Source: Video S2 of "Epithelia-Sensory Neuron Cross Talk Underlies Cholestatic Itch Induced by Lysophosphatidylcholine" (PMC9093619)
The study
The authors examine which molecules act on skin keratinocytes and on sensory neurons in itch linked to cholestatic liver disease, using mice, cultured cells, monkeys and patient sera. One molecule tested is the microRNA miR-146a.

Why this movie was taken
It is part of the tests of miR-146a on sensory neurons kept in their ganglion. An intact dorsal root ganglion (DRG, L4 or L5) from a naive Pirt-GCaMP3 mouse is held in oxygenated artificial cerebrospinal fluid and imaged ex vivo on an upright confocal microscope. The calcium indicator GCaMP3 (green, brighter when calcium rises) is expressed in more than 96% of DRG sensory neurons. Single panel. Printed labels give the condition: the first frame reads "Baseline", the last "capsaicin" (a TRPV1 agonist). The paper's matching figure uses miR-146a at 300 nmol/L and capsaicin at 1 µmol/L; a miR-146a period between the two labels is expected but not confirmed from the frames seen. Frame interval and scale are not stated; many frames in the file are repeats.

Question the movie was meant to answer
Does calcium in DRG neurons change under each condition, and if so, in which cells?

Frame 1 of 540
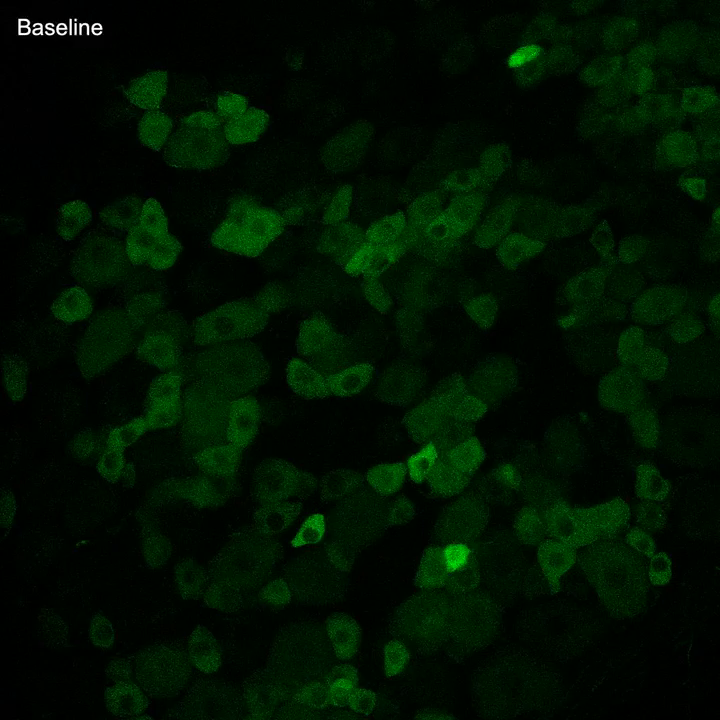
This ganglion holds the cell bodies of the sensory neurons that link skin and deeper tissues to the spinal cord. Each soma normally sits beside its axon, wrapped in unlabelled satellite glia, and can be invaded by spikes from the periphery. With the ganglion in a bath, the somata themselves become the sensors: channels opened by a ligand depolarise the membrane, calcium enters directly or through voltage-gated channels, and GCaMP3 brightens. The small somata scattered among much larger, dimmer ones fit the usual mix of small nociceptors and itch neurons with large mechanosensory and proprioceptive neurons, although size alone does not identify a cell.

The experiment asks which neurons respond to miR-146a, if it is applied as expected, and to capsaicin, which opens TRPV1, found mainly in small-diameter neurons. In other work the extracellular microRNA let-7b, a TLR7 ligand, causes pain when injected into the paw, so an RNA can probably act as a ligand rather than by silencing genes. Whether neurons do the sensing is disputed: one study finds TLR7 in satellite glia and macrophages of the ganglion but not in neurons (PMC8447680), so an indirect response is possible.

At baseline most neurons appear to be at rest, with weak cytoplasmic GCaMP3 and dark nuclei in many cells, as expected where the sensor stays out of the nucleus. A few small somata are already bright, perhaps from spontaneous activity, higher expression or injury; one frame cannot separate these.

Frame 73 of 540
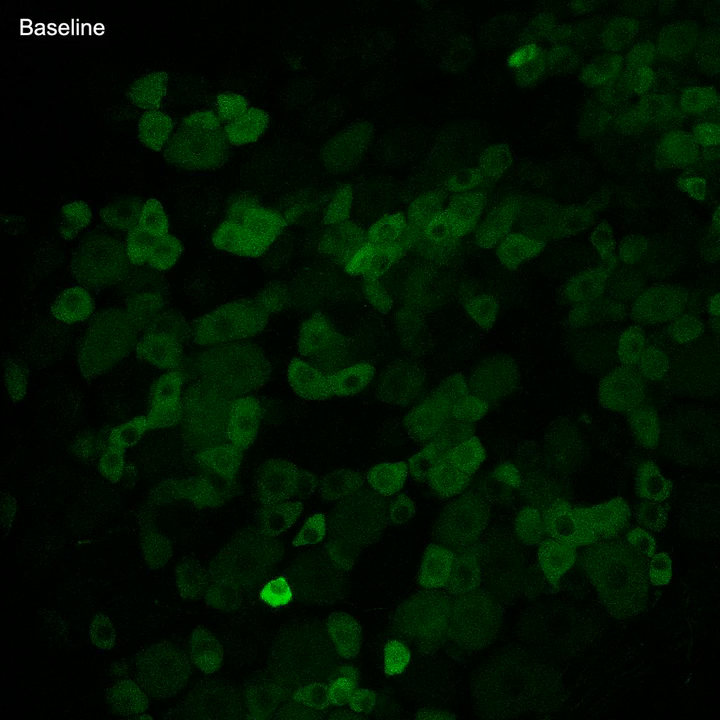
A small subset of neurons is firing, or at least admitting calcium, on its own before any drug label appears. Small somata brighten and dim separately: a teardrop-shaped neuron flares, falls back, then brightens again more weakly, and a neighbour that began dim lights up twice, with a return to rest in between. Two cells that were bright at the start have faded. Changing expression could not do this, so calcium transients now best explain several of the bright cells in the first note. Recovery also argues against dying cells with lost calcium control.

The lack of synchrony points to local excitability rather than a shared stimulus. Spontaneous spikes opening voltage-gated calcium channels are likely, perhaps promoted by cutting the axons during dissection, though store release is possible.

Most neurons, including the large ones, stay near rest. A later drug response must therefore exceed this background or recruit quiet cells; slight focus drift makes small changes unreliable.

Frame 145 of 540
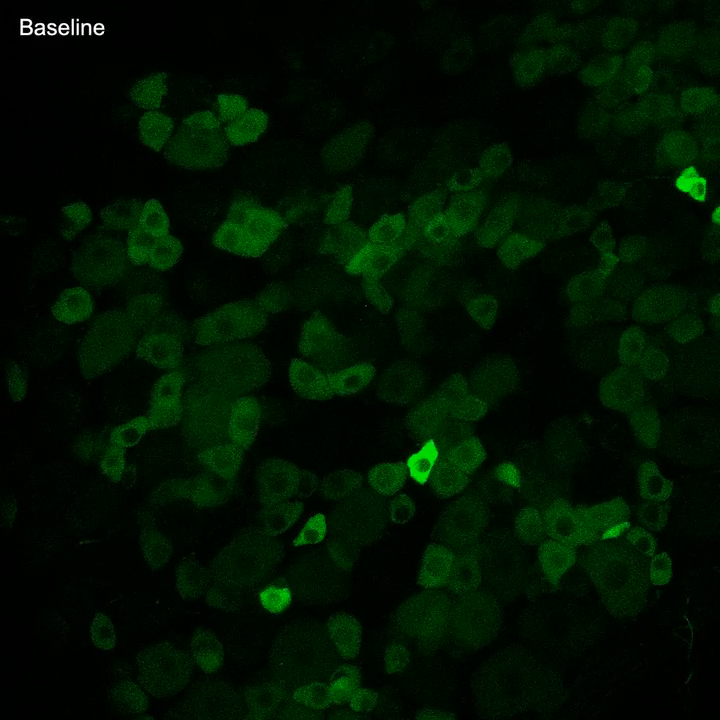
Still at baseline, the spontaneously active neurons show two patterns: brief, repeating calcium transients and a sustained rise, and one cell shows both. The teardrop neuron flares, returns to near rest, flares again and is already falling, as expected if short spike bursts are followed by calcium clearance through pumps and exchangers. A small neuron wedged among quiet cells, which was among those bright at the start and had since gone quiet, first gives a short flare, then brightens abruptly and stays high. It has probably moved from single bursts to repeated firing that keeps calcium entering faster than it is cleared, although slow clearance or early injury could do the same. Its nucleus stays dark, which argues against the nuclear filling seen in sick GCaMP-expressing cells.

That neuron's immediate neighbours stay dim, so its activity does not visibly spread. In the upper right, two touching somata are now bright together; coupling through satellite glia is possible, but one coincidence cannot show it.

The active set keeps changing while large neurons remain quiet. Prolonged brightness in a small cell is therefore not by itself evidence of a drug response.

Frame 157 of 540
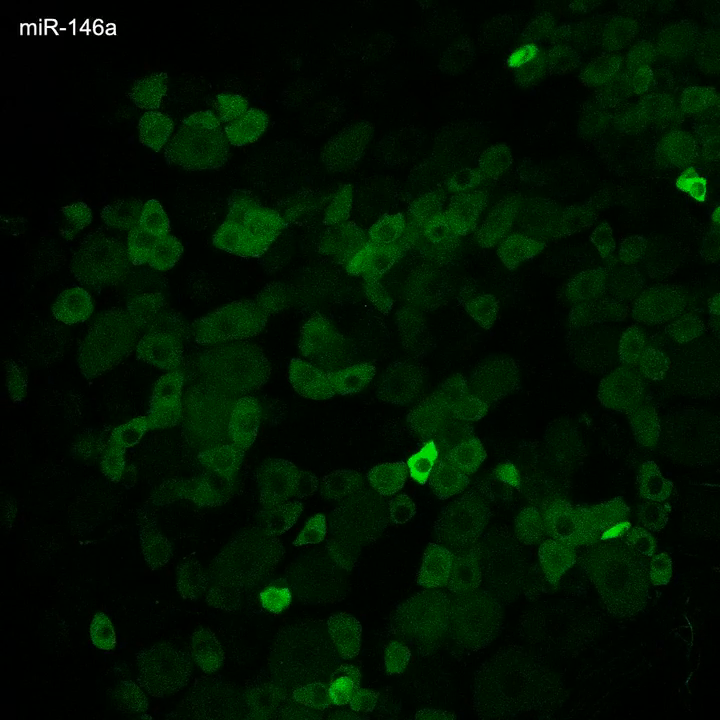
The printed label now confirms miR-146a, but the ganglion shows no clear population response at its start: calcium rises in a few separate small neurons while most, including the large ones, stay near rest. The strongest riser, a small soma in the upper part of the field, is not a new recruit. It was bright at the start and through much of baseline, went quiet, and lit up again just before the label, so spontaneous activity is the simplest explanation. The label cannot date when RNA reached the cells.

Two small neurons in the lower part of the field also brighten before the label, one only modestly. If miR-146a acts as a ligand, opening of TRPV1 or another cation channel could produce such rapid entry, with scatter from uneven diffusion and receptor expression. Ongoing activity still explains it as well: no more cells rise here than in an ordinary baseline step, the teardrop neuron subsides, a sliver-shaped cell dips and flares again, and the sustained neuron stays high. Persistent recruitment of quiet cells would be stronger evidence.

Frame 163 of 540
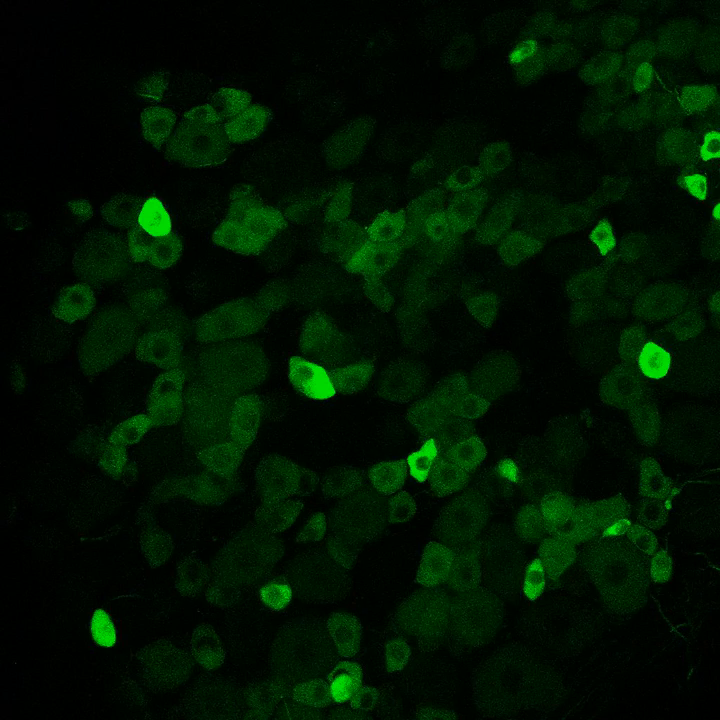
Several previously quiet small and medium neurons now have high calcium, the first clear recruitment since the miR-146a label. One member of a tight trio, a round cell on the opposite side of the ganglion, an oval cell near its lower margin and the left member of a touching pair curved beneath a large dim soma were all visible at rest, then rise together in one step. The focus has also shifted, bringing axons into view, so other newcomers, such as a spindle-shaped soma, are less certain.

About eight quiet cells light up in this one step, against three at most in any baseline step, so the rise exceeds the asynchronous baseline. Direct opening of cation channels, followed by voltage-gated calcium entry, fits if miR-146a acts as a ligand. Disturbance from adding solution remains possible, since the tissue itself moved. The trio's two other members, the right member of the curved pair and the large neurons stay dim, suggesting selective sensitivity rather than spread or a general calcium rise. In the curved pair's responder only the side away from its nucleus is bright, inside the outline the cell had at rest. Calcium may still be spreading through that soma, or the scan caught it partway through its rise.

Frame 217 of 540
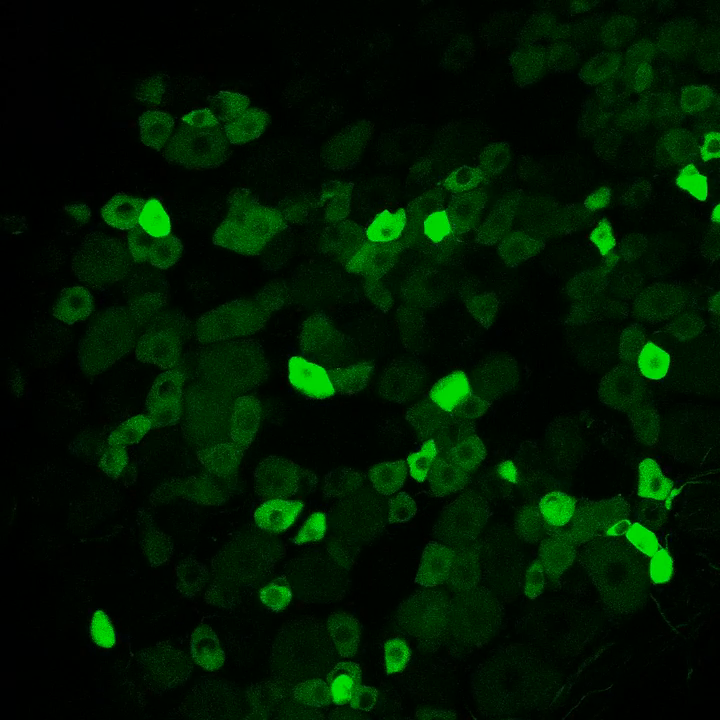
Neurons are still being recruited during miR-146a, now one after another rather than in a single step, and many keep their calcium high. A touching pair beside a large, quiet neuron rises first and stays bright. Two neighbours near the lower middle follow almost together, but only one is a new recruit; the other is the teardrop neuron, flaring again after its baseline bursts. Then come a medium-sized central cell, several scattered small cells and finally a compact soma that had also flickered at baseline. This spread of onsets fits gradual RNA penetration and unequal receptor sensitivity. Sustained cation entry or repeated firing could hold calcium up. Paired onsets might reflect coupling through satellite glia, but other touching neighbours stay dim, including the right member of the curved pair.

The accumulation strengthens the case for a drug response over a brief solution disturbance, although progressive injury remains possible without a vehicle control. Spontaneous activity persists: the sliver-shaped cell falls and flares again, and a small spindle-shaped neuron fades. The large neurons remain near rest.

The left member of the curved pair has filled with signal throughout and stays near saturation, so its rise was a lasting calcium load in one whole soma.

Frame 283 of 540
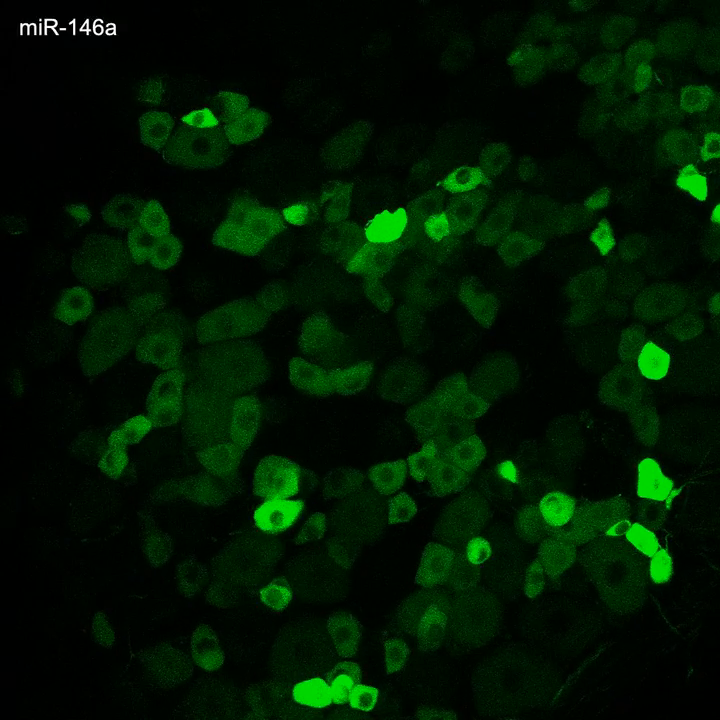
The miR-146a-period response is now turning over: some recruited neurons clear their calcium while others join, so the active population changes rather than simply growing. The trio's bright member and a medium-sized central soma decline gradually, another central soma stays high before dropping, and the oval neuron near the lower margin also returns toward rest. Pumps, exchangers and mitochondria probably lower calcium once entry slows, through channel desensitisation or an end to firing.

These recoveries weaken my progressive-injury explanation for those cells. New activity appears in two touching neurons at the lower margin, then in a soma beside an already bright cell and, last, in scattered small cells. Late onsets fit slow RNA penetration, but spontaneous activity continues, as one small neuron falls, flares and falls again.

A few neurons stay bright and now lose their dark nuclear outline. That could mean calcium overload, although detector saturation could also hide the nucleus. Large neurons stay near rest.

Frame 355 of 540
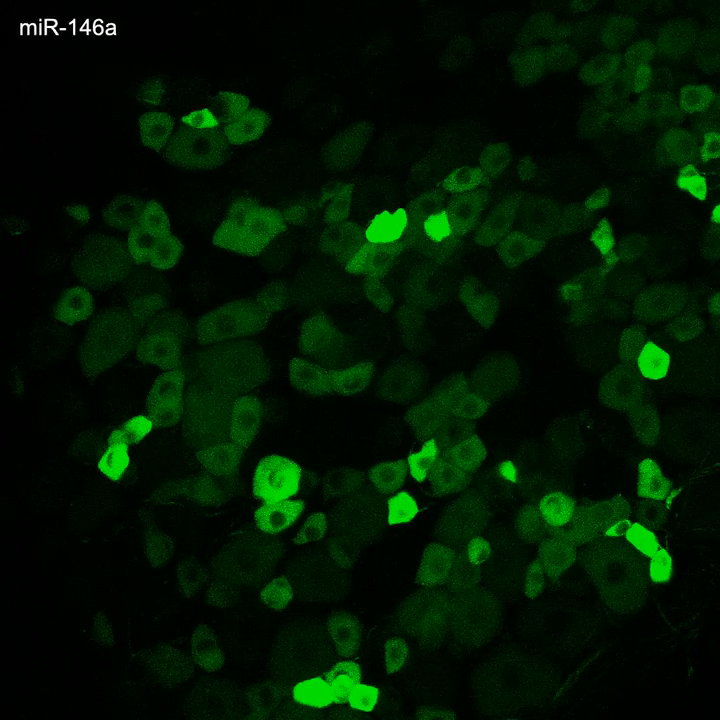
The miR-146a-period response continues as turnover, and several neurons now load calcium gradually rather than in a step. In one touching pair the lower cell falls early while the upper climbs steadily; a compact soma nearby and one of two touching neurons on the opposite side also ramp up. A slow climb fits repeated firing or a sustained cation current outpacing clearance. The pair's opposite courses argue against shared coupling driving both cells.

Brief activity persists: a small neuron near the lower margin flares, falls and rebounds weakly before quieting, and a central soma drops, then is bright again. Such cycling could be bursts of firing, spontaneous or drug-enhanced.

Other neurons clear their calcium, including a very bright soma near the axon bundle, whose darker interior is visible again. For that cell, detector saturation or reversible loading is likelier than the terminal overload I raised. Large neurons stay near rest, so sensitivity remains selective.

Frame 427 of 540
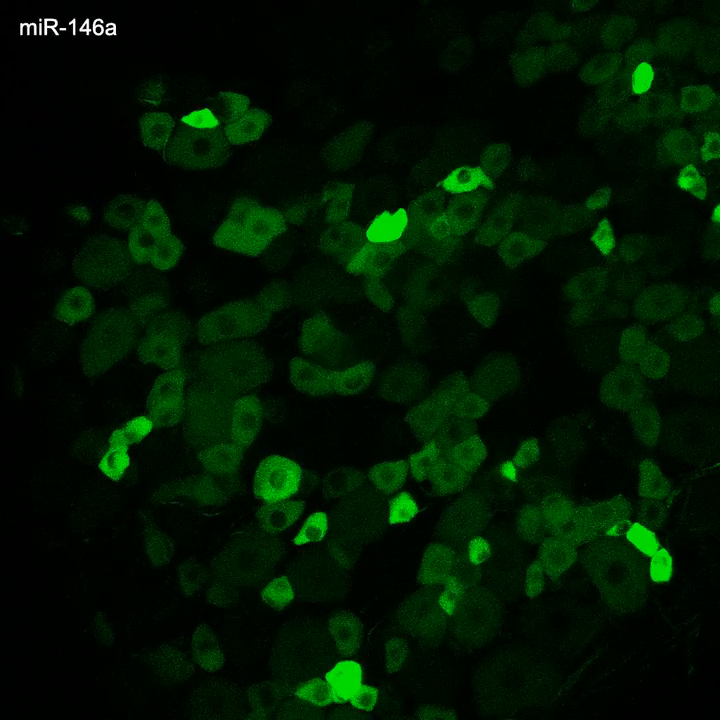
Clearance now roughly balances recruitment, and single neurons show how differently each one handles its calcium. A pentagonal soma near the right edge sinks smoothly from very bright to rest, as expected if entry stops and pumps, exchangers and mitochondria remove a large load. A small central soma instead drops abruptly, fires up again, then drops once more, which suggests bursts of spikes separated by silence. Its fast recoveries show that the slower decline elsewhere is not set by the sensor alone.

In the lower-margin cluster the middle neuron climbs until its nucleus is hidden, while its two bright neighbours fall, again favouring cell-by-cell control over shared coupling. Several of the cells that rise late are returning rather than new. An oval soma in the upper right jumps to saturation and stays high, as it had done at baseline and once earlier under miR-146a, and a thin process beside it brightens in the same step, as expected if calcium also enters its axon. The teardrop neuron comes back on, and a star-shaped central neuron that has fluctuated for some time reaches its highest level near the end. Large neurons remain near rest.

Drug-driven and spontaneous firing still cannot be separated cell by cell. The recovered neurons are useful, though: a capsaicin rise in them would suggest they carry functional TRPV1 and survived this load.

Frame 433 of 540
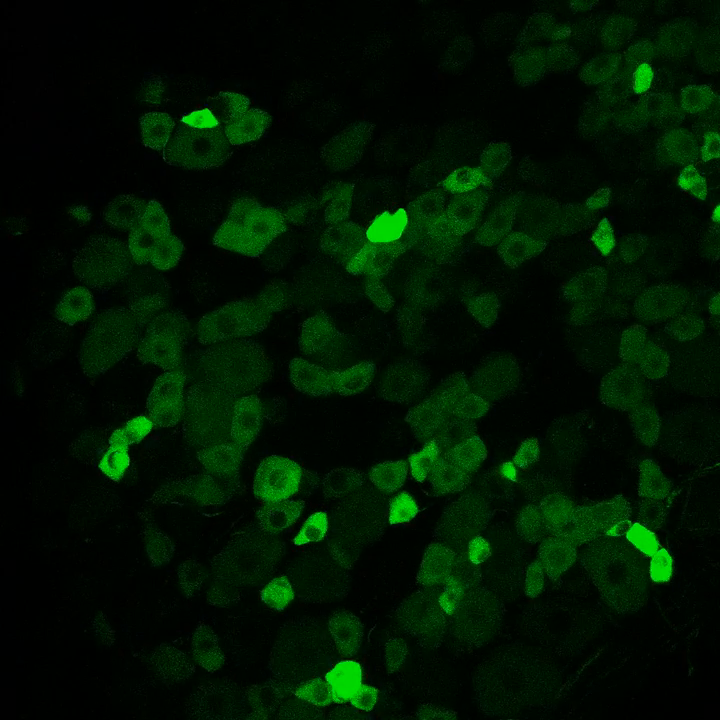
The neurons continue their cell-by-cell turnover, with no sign yet of the broad rise that strong TRPV1 opening should cause in sensitive cells. The condition label is blank here, but it has been blank for stretches all through the recording, so this gap says nothing about a change of solution.

Two cells that had recently brightened are clearing calcium. The star-shaped neuron dims in a single step, and the oval soma in the upper right falls more modestly from near saturation. Short bursts that end, followed by extrusion and mitochondrial uptake, would explain this. In the lower central cluster, the small angular neuron that was continuously bright at the end of baseline rises again from a dim state while the cells pressed against it barely change, most likely another burst of its own.

The brightest somata hold their load and the large neurons stay at rest. This mixed state is the reference for capsaicin: saturated cells can show little further rise, so dim or recovered small neurons will be the most informative.

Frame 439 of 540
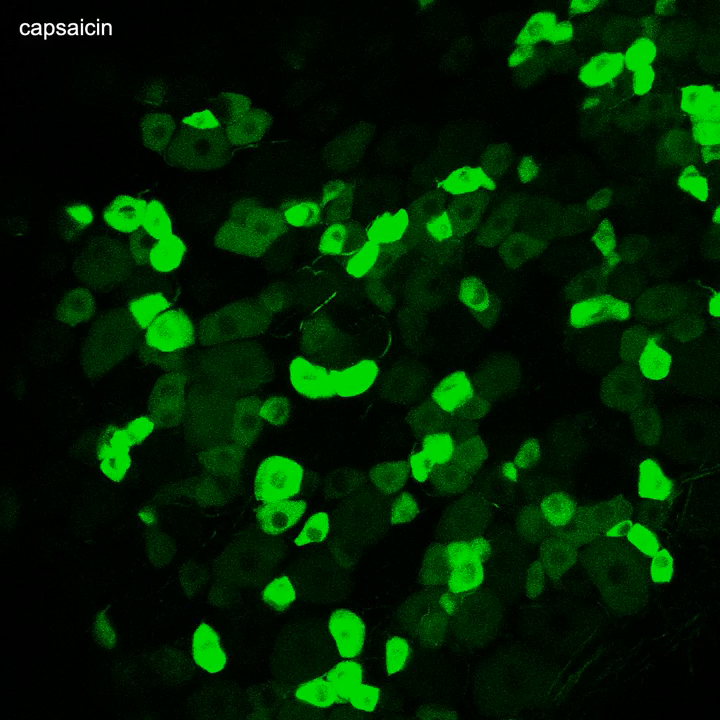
Capsaicin has produced the broad, near-synchronous calcium rise expected when TRPV1 opens. Dozens of scattered small and some medium neurons go from dim to very bright within one recorded step. Cation entry through TRPV1, boosted by depolarisation and voltage-gated calcium channels, probably drives it. The single step contrasts with the staggered miR-146a recruitment, although a gap in recording could hide the onset.

Both members of the touching pair curved beneath a large dim soma were at rest and now nearly saturate. The left one had responded early under miR-146a and recovered; the right one had not responded at all, so capsaicin unites two neighbours that the earlier period separated. The recovered pentagonal soma also rises again, and both flanking neurons in the lower-margin cluster, which had been clearing calcium, climb again, so these cells survived their earlier load and probably carry functional TRPV1. Thin axons brighten too, consistent with calcium entry there, though a slight focus change may contribute.

Selectivity persists: large neurons and several smaller ones stay dim beside responders. A spindle-shaped neuron toward the right, recruited under miR-146a and below saturation, does not rise, and one previously bright compact soma below the centre falls, so recent activity does not guarantee a capsaicin response.

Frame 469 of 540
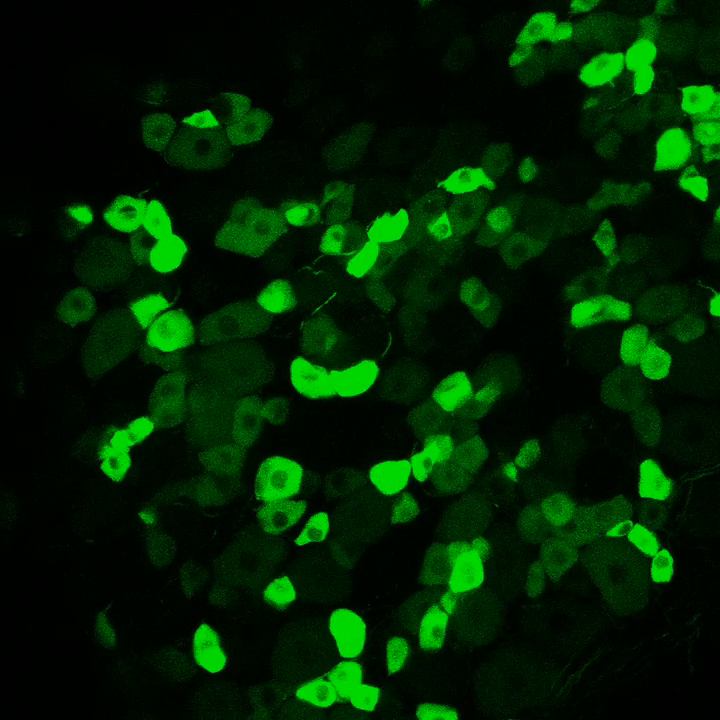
The capsaicin response now has a second, slower phase: after the near-synchronous first step, further small and medium neurons load calcium one at a time. A soma near the right edge, one in the lower middle and one on the lower margin rise first. A medium-sized neuron touching a bright central pair soon follows and saturates, while a soma left of centre climbs over several recorded steps and others join only at the end. Lower TRPV1 density or slower capsaicin penetration would delay these cells, though spontaneous or lingering miR-146a-driven firing may account for a few.

The curved pair stays near saturation, suggesting continued entry or overwhelmed clearance. Meanwhile, a central neuron with a clear nuclear outline and several small cells dim, perhaps through calcium-dependent TRPV1 desensitisation. The large neurons remain quiet.

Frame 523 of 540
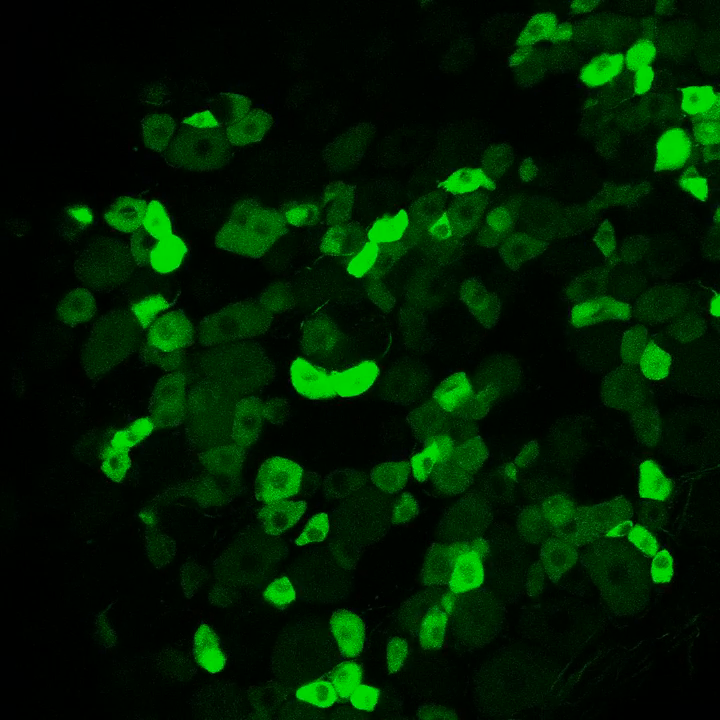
The capsaicin response has passed into recovery: neurons clear calcium one by one, and no new group joins. Three of the late joiners clear first and at nearly the same time: the saturated soma in the lower middle, the soma left of centre and a neuron toward the right each lose most of their load within about five recorded steps, and the lower-middle soma's dark nucleus reappears. Cells that joined late can therefore also be brief, perhaps because they carry less TRPV1, whereas many first-step responders stay bright. In another study of Pirt-GCaMP3 ganglia, capsaicin signals with longer lags also tended to be shorter, and many ended while capsaicin was still present, which was attributed to TRPV1 closing (PMC7961361). Desensitisation or an end to firing probably cuts entry here too, letting pumps, exchangers and mitochondria catch up; nothing in the frames marks a washout. Later, a first-step responder near the lower margin begins to regain its nuclear outline.

Recovery is uneven. The neuron toward the right dims while the soma it touches stays bright, and the curved pair and the central pair remain near saturation. This argues against bleaching as the main cause. The persistent cells may have more TRPV1, weaker clearance or early injury, and saturation could hide a partial fall. The large neurons remain quiet throughout, so the capsaicin response stayed selective.

